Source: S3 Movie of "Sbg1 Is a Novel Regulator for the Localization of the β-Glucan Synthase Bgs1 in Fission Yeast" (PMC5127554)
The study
The authors characterise Sbg1, a small, previously uncharacterised protein with a SKN1 domain, in Schizosaccharomyces pombe. They delete or deplete it and examine cytokinesis, the septum and cell wall, and glucan synthases.

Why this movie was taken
It is part of the basic description of cells without the sbg1 gene (sbg1Δ). Spores from dissected tetrads germinated on a YE5S plate, and the resulting cells were imaged by spinning-disk confocal microscopy 24 h after dissection, at about 23.5–25°C. Rlc1-tdTomato (red; myosin regulatory light chain) marks the contractile ring; GFP-Psy1 (green) marks the plasma membrane. Four panels, unlabelled: from their appearance, top left is Rlc1 in grey, top right Psy1 in grey, bottom left the merge, bottom right transmitted light. One frame every 10 min; printed clock (h:min) from 00:00 to 10:10. No scale bar. No wild-type cell is shown alongside. Whether fluorescence frames are projections is not stated for this movie.

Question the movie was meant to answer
In a cell lacking sbg1, how do the contractile ring, the plasma membrane and the cell shape behave over about 10 h?

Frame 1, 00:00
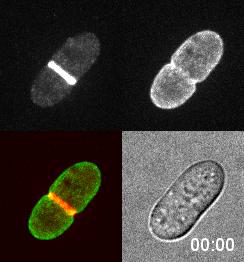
A fission yeast cell divides by building a ring of actin and myosin-II at its equator and drawing it inward while glucan synthases, delivered to the membrane behind it, lay down a septum. Because turgor pushes the membrane against the wall, furrow ingression depends heavily on septum growth; the ring guides that growth and adds tension. In wild-type cells near 25°C, constriction typically takes about half an hour, after which the daughters digest the primary septum and separate. This movie asks how far that sequence gets in a cell without Sbg1, and whether its wall keeps its shape. Rlc1 reports the myosin in the ring, and the syntaxin Psy1 reports the plasma membrane.

The cell has already assembled a compact ring, which appears as a single straight Rlc1 band seen edge-on, somewhat nearer one pole. Ingression has probably begun: the Psy1-marked membrane dips inward at both ends of the band, while the outer outline is only gently waisted, so new wall probably fills the notches. The furrow is still wide open and no complete septum is evident. The cell is short and stout, perhaps because it grew from a spore without Sbg1, but one frame cannot establish the cause or show whether the ring is moving or stalled.

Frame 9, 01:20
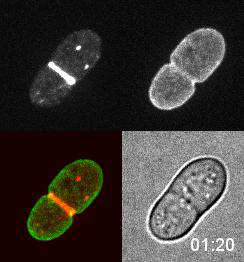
The ring has nearly stalled. Over 80 minutes, more than twice the usual wild-type constriction time, the Rlc1 band and the gap between the Psy1-marked notches shorten by only about 2%. Myosin is therefore retained at the division site with almost no furrow advance. Since septum growth normally drives ingression against turgor, slow glucan deposition without Sbg1 is a plausible cause, though weak ring tension or poor ring-to-membrane anchoring could look the same. Psy1 shows no bright membrane sheet across the middle, so closure is unlikely.

Growth continues meanwhile, and mainly in one half: the larger half gains about 15% in projected area and nearly 10% in width, as if its side wall yields to turgor as well as its tip, while the smaller half gains only a few percent.

From about 00:40, Rlc1 also gathers outside the ring, first as faint specks and then, by 01:10, as two bright clumps in the larger half, with weaker specks in the smaller one. These might be new myosin nodes coalescing abnormally, or material lost from the ring; the frames do not show where they come from.

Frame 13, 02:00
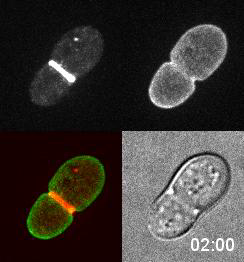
The ring remains intact but its advance is barely detectable. In 40 minutes the Rlc1 band and the gap between the Psy1-marked notches each shorten by only about 2%, close to the measurement limit, so this is either very slow ingression or a standstill.

The ring probably also takes in outside myosin. One Rlc1 clump in the larger half moves along the cell side toward the ring between 01:20 and 01:30, stretches beside its end by 01:40, and is no longer separate by 01:50, when a new speck sits at the ring's other end in the smaller half. Actin filaments extending from the ring could let myosin pull the clump in, though ten-minute steps and the saturated ring signal do not allow its uptake to be measured. The other clump drifts toward the pole and is flanked by small specks at 01:50, but at 02:00 it is again one compact, slightly dimmer spot, so it persists.

The larger half swells by about a tenth in area, gaining more in width than in length, while the smaller half hardly changes. Refractile material at both furrow edges fits thick wall filling the notches, although its visibility varies with focus. Psy1 still shows no closing membrane sheet.

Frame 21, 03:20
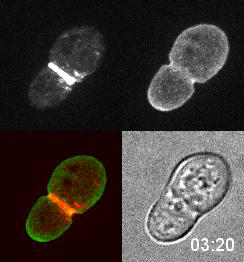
The division site has now effectively stopped advancing. Over 80 minutes, neither the Rlc1 band nor the gap between the Psy1-marked notches shortens by a reliable amount. The ring has not fallen apart: it keeps its myosin, and one end thickens. Septum growth too slow to advance against turgor would explain this, but weak ring tension remains possible. From 02:10 a dark line crosses the neck in transmitted light, beside the ring; because Psy1 shows no sharp sheet there, it is more likely the rim of a shallow wall ingrowth, or the base of the swollen half, than a finished septum.

Rlc1 outside the ring becomes more dynamic. The remaining clump spreads into a row of specks near the pole at 02:20, is one bright clump again at 02:30, then dwindles and is gone by 03:20. Rlc1 strands appear beside the ring in the smaller half at 02:40 and in the larger half at 02:50. A cluster on the larger half's side at 03:10 is replaced ten minutes later by bright specks flanking the thick ring end. Some of it was probably pulled in, though new assembly there, or strands unravelling from the ring, are possible.

The larger half becomes rounder as it swells: its width grows by about 11% and its length by only about 4%, consistent with a yielding side wall.

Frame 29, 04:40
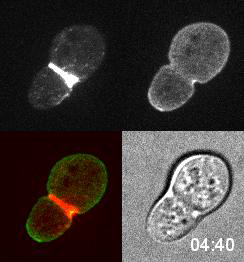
The ring is gathering myosin at one edge but still not closing. Rlc1 specks scattered around the larger half's far cortex at 03:50 give way at 04:00 to a long strand there, while another strand reaches from the thick ring end along that half's side. Ten minutes later the far strand is gone and the attached one is shorter and thicker. By 04:40 that end is a broad wedge, with a faint Rlc1 trail along the smaller half's side. Specks probably coalesced into actomyosin cables that contracted toward the ring, although ten-minute steps cannot trace the far strand into it. The reverse, ring material peeling outward, is also possible: fission yeast rings without Sbg1 have been seen to unravel [PMC5066963].

Despite this added myosin, the Psy1-marked notches come no closer and no membrane sheet crosses between them. Myosin supply is therefore unlikely to be limiting; weak septum growth remains plausible, but a disorganised wedge may pull poorly. Psy1 also becomes brighter at the wedge's notch than at the opposite one.

The larger half goes on swelling, by roughly a tenth in area, and almost all of it sideways: width grows by about 8% and length by about 2%. The smaller half does not change, so one half's wall still yields while the other's holds.

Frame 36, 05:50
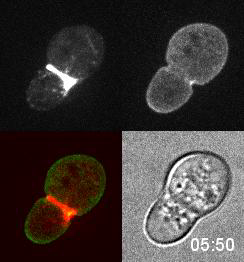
The cell keeps its ring for nearly six hours without closing it, and its expansion now slows sharply. The gap between the Psy1-marked notches does not shorten measurably, no membrane sheet crosses it, the larger half gains only about 3% in area and the smaller none. In *cps1-191* glucan synthase mutants, cells arrest with two nuclei and an unconstricted ring, but sbg1Δ populations are reported to pass through several mitotic cycles without a septum, many ending with more than four nuclei [PMC5066963]. This ring may therefore reflect an arrest or may simply outlast further nuclear cycles; nuclei are not shown.

Myosin outside the ring keeps reorganising, now prominently in the smaller half too. Rlc1 extends beside the thin ring end in the larger half at 05:00; strands appear in the smaller half at 05:30, bright clumps in both halves at 05:40, and mostly ring-adjacent specks in the smaller half ten minutes later, with a faint long strand in the larger. The wedge persists with short projections, which could be cables being drawn in or ring material peeling away. This continued turnover argues against simple loss of viability.

The smaller half's interior also becomes polarised: by 05:40 its refractile granules crowd beside the ring and its polar end turns smooth. The frames do not show what clears it.

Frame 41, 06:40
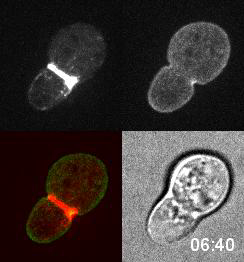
The division site stays stalled while the cell keeps building and dismantling actomyosin outside the ring, increasingly in the smaller half. The gap between the Psy1-marked notches is unchanged, no membrane sheet spans it, the larger half widens by only about 2% and the smaller not at all, so septum growth is undetectable and surface expansion nearly so.

Rlc1 forms a spur beside the wedge and specks within the larger half at 06:00. At 06:10 strands line the smaller half's side and pole, and another lies along the larger half beside the thin ring end. By 06:30 a curved Rlc1 arc lies inside the smaller half's outline; ten minutes later it is gone, and Rlc1 instead marks a strand along that half's cortex from the thin ring end, with bright specks near the wedge. The arc is probably a transient actomyosin cable or a partial ring. It could have moved to the cortex or simply come apart, and the frames cannot settle which. No Psy1-marked furrow forms with it, so it does not start a second division site.

The wedge looks no larger, so any capture of myosin is probably roughly balanced by loss. Granules stay crowded beside the ring in the smaller half, leaving its pole smooth.

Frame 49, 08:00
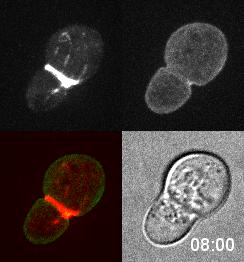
The ring remains stalled while actomyosin outside it cycles between cables and clumps. A strand crosses the smaller half from the wedge toward its pole at 07:00; the larger half then takes over. Branched Rlc1 strands run from the wedge into that half at 07:10 and have mostly gone ten minutes later. A clump with a tail lies near its far side at 07:30, and a compact, star-like focus is present at 07:50. By 08:00 the focus has been replaced by several separate short strands and a small loop near the pole, while a bright bar sits beside the wedge in the smaller half. Myosin probably gathers actin filaments into foci that then fall apart, but new assembly could give the same sequence. If these are projections, the strands may lie on the cortex above or below.

The wedge also changes shape: its bulk now sits farther inward, with a point trailing along the larger half. This reorganisation yields no closure: the Psy1-marked gap and both halves stay essentially the same size, and no distinct membrane sheet crosses. Cytoplasmic granules keep rearranging and the membrane outline stays whole, so the cell has stalled in dividing but has not lysed; whether its nuclear cycle has also stopped is not shown.

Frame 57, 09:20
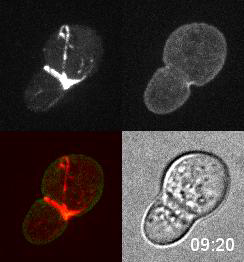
The scattered actomyosin in the larger half now organises into one long cable linking the stalled ring to the far pole. At 08:10 one strand hangs from the pole and a short piece rises from the ring; by 08:20 they form a nearly continuous cable, with a second, separate strand beside it. The cable is gapped and side-branched at 08:30 and 08:40, loses its ring-side portion by 08:50, starts to refill at 09:00, and is nearly continuous and hooked at 09:10. Ten minutes later the hook looks like a loop and the cable is still there. Because it regains much the same path, an actin track may have persisted while its myosin came and went, though complete reassembly is possible.

The cable's far end stays near the pole, so the ring is not simply reeling it in. The ring band bends where the cable joins, and a thicker Rlc1 arm runs from the wedge along the larger half's side. Pulling on the ring could cause this, as could local myosin rearrangement or the ring unravelling along the cable.

The Psy1-marked gap and both halves remain essentially unchanged. Dark bands cross the neck between the granules, but Psy1 shows no sharp membrane sheet there, so these bands are not evidence of a septum.

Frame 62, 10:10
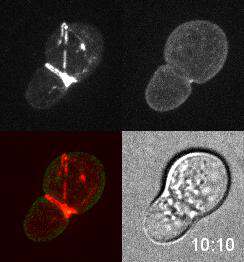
The long cable proves durable while the actomyosin around it keeps remodelling, and the cell ends the movie still undivided. Rlc1 holds the same path from the wedge toward the far pole for the whole 50 minutes. Its polar hook narrows, then opens by 10:10 into two nearly parallel strands, while gaps appear along the shaft. A stable actin bundle, perhaps anchored near the pole, could explain this.

Alongside it, the wedge's arm shortens by 09:30. Two specks joined by a faint strand give way to one clump at 09:40, a long strand curving back to the wedge at 09:50, and a compact focus at 10:00 that persists to the end. Repeated gathering and loosening of one network is likely, but reassembly remains possible.

The Psy1-marked gap and both halves are unchanged. A dark line still crosses the neck in transmitted light, broken by granules, but the thin part of the Rlc1 band shows a dim core at 09:30 and 10:10, as expected if the near and far sides of a slightly tilted, open ring are being resolved. Over ten hours, this sbg1Δ cell keeps its ring and abundant myosin but never closes the furrow, consistent with defective septum growth, though disorganised ring tension may contribute.

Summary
A fission yeast cell divides by coupling an actomyosin ring to a growing septum; the ring guides glucan deposition, and the new wall holds the furrow against turgor. Here the ring is already assembled and the membrane notched at 00:00, but ingression is minimal. The Rlc1 band and the Psy1-marked gap narrow by only about 3–5% by 02:00, close to the measurement limit, then make no clear progress through 10:10. Meanwhile the larger half swells from a blunt cylinder to nearly a sphere, gaining about two-thirds in projected area, mostly at a fairly steady pace before about 04:40, while the smaller half changes little. The waist therefore looks deeper mainly because the larger half bulges beside it.

The ring keeps its myosin. From about 00:40 Rlc1 also forms clumps outside it; one probably joins the ring by 01:50. Myosin gathers into a wedge at one ring edge by 04:40, and strands and foci then come and go in both halves. A long cable between ring and far pole first forms by 08:20, breaks up, and persists from 09:10 to the end. The cell never closes.

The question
The movie answers the descriptive question clearly for this cell. The ring persists for ten hours but loses its even shape (00:00 versus 05:50 and 10:10). The plasma membrane stays notched, with no closing sheet, and its gap is no narrower at 10:10 than at 02:00. The larger half becomes round, mainly between 00:00 and 04:40. Psy1 dimming is probably bleaching, so it should not be read as membrane loss, and the ring's Rlc1 is too bright on this display to tell whether its myosin content changes.

The cause is answered only partly. Defective septum growth and a yielding wall fit, but neither glucan nor tension is shown. The study's other movies help: a wild-type cell closes its ring and fills its septum within about an hour, and GFP-Bgs1 marks that site but forms no band at the rings of the sbg1Δ cell beside it. That sbg1Δ cell, however, loses its rings and builds new ones within hours, and elsewhere sbg1Δ rings are reported to dismantle rather than constrict while nuclei keep dividing [PMC5066963]. A ring held for ten hours may therefore not be typical, and one cell cannot give penetrance.

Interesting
1. Only one half swells strongly. Growth machinery or weak wall may be concentrated there. The asymmetry is clear; the cause is uncertain. Imaging glucan synthases and Cdc42 activity, with lectin-marked old wall, across many cells would test this.

2. Myosin builds up at one ring edge, and Psy1 becomes uneven with it: the two notches are about equally bright until about 02:30, but from about 05:30 the wedge's notch is about 1.6 times brighter. That edge may anchor the ring or capture cables better, the wedge may be ring unravelling, folded membrane may brighten Psy1, or very bright Rlc1 may leak into that channel. I am confident of the wedge, less so of its link to membrane. Face-on ring imaging with actin, exocyst and septum-glucan markers, plus Rlc1 photobleaching, could separate these.

3. A long Rlc1 cable holds its path while nearby foci remodel. It may be a stable actin bundle anchored near the pole and pulling on the ring. Its persistence is clear; anchoring and tension are guesses. Laser-cutting it while imaging LifeAct and Rlc1 every few seconds would show recoil; latrunculin would test actin dependence.

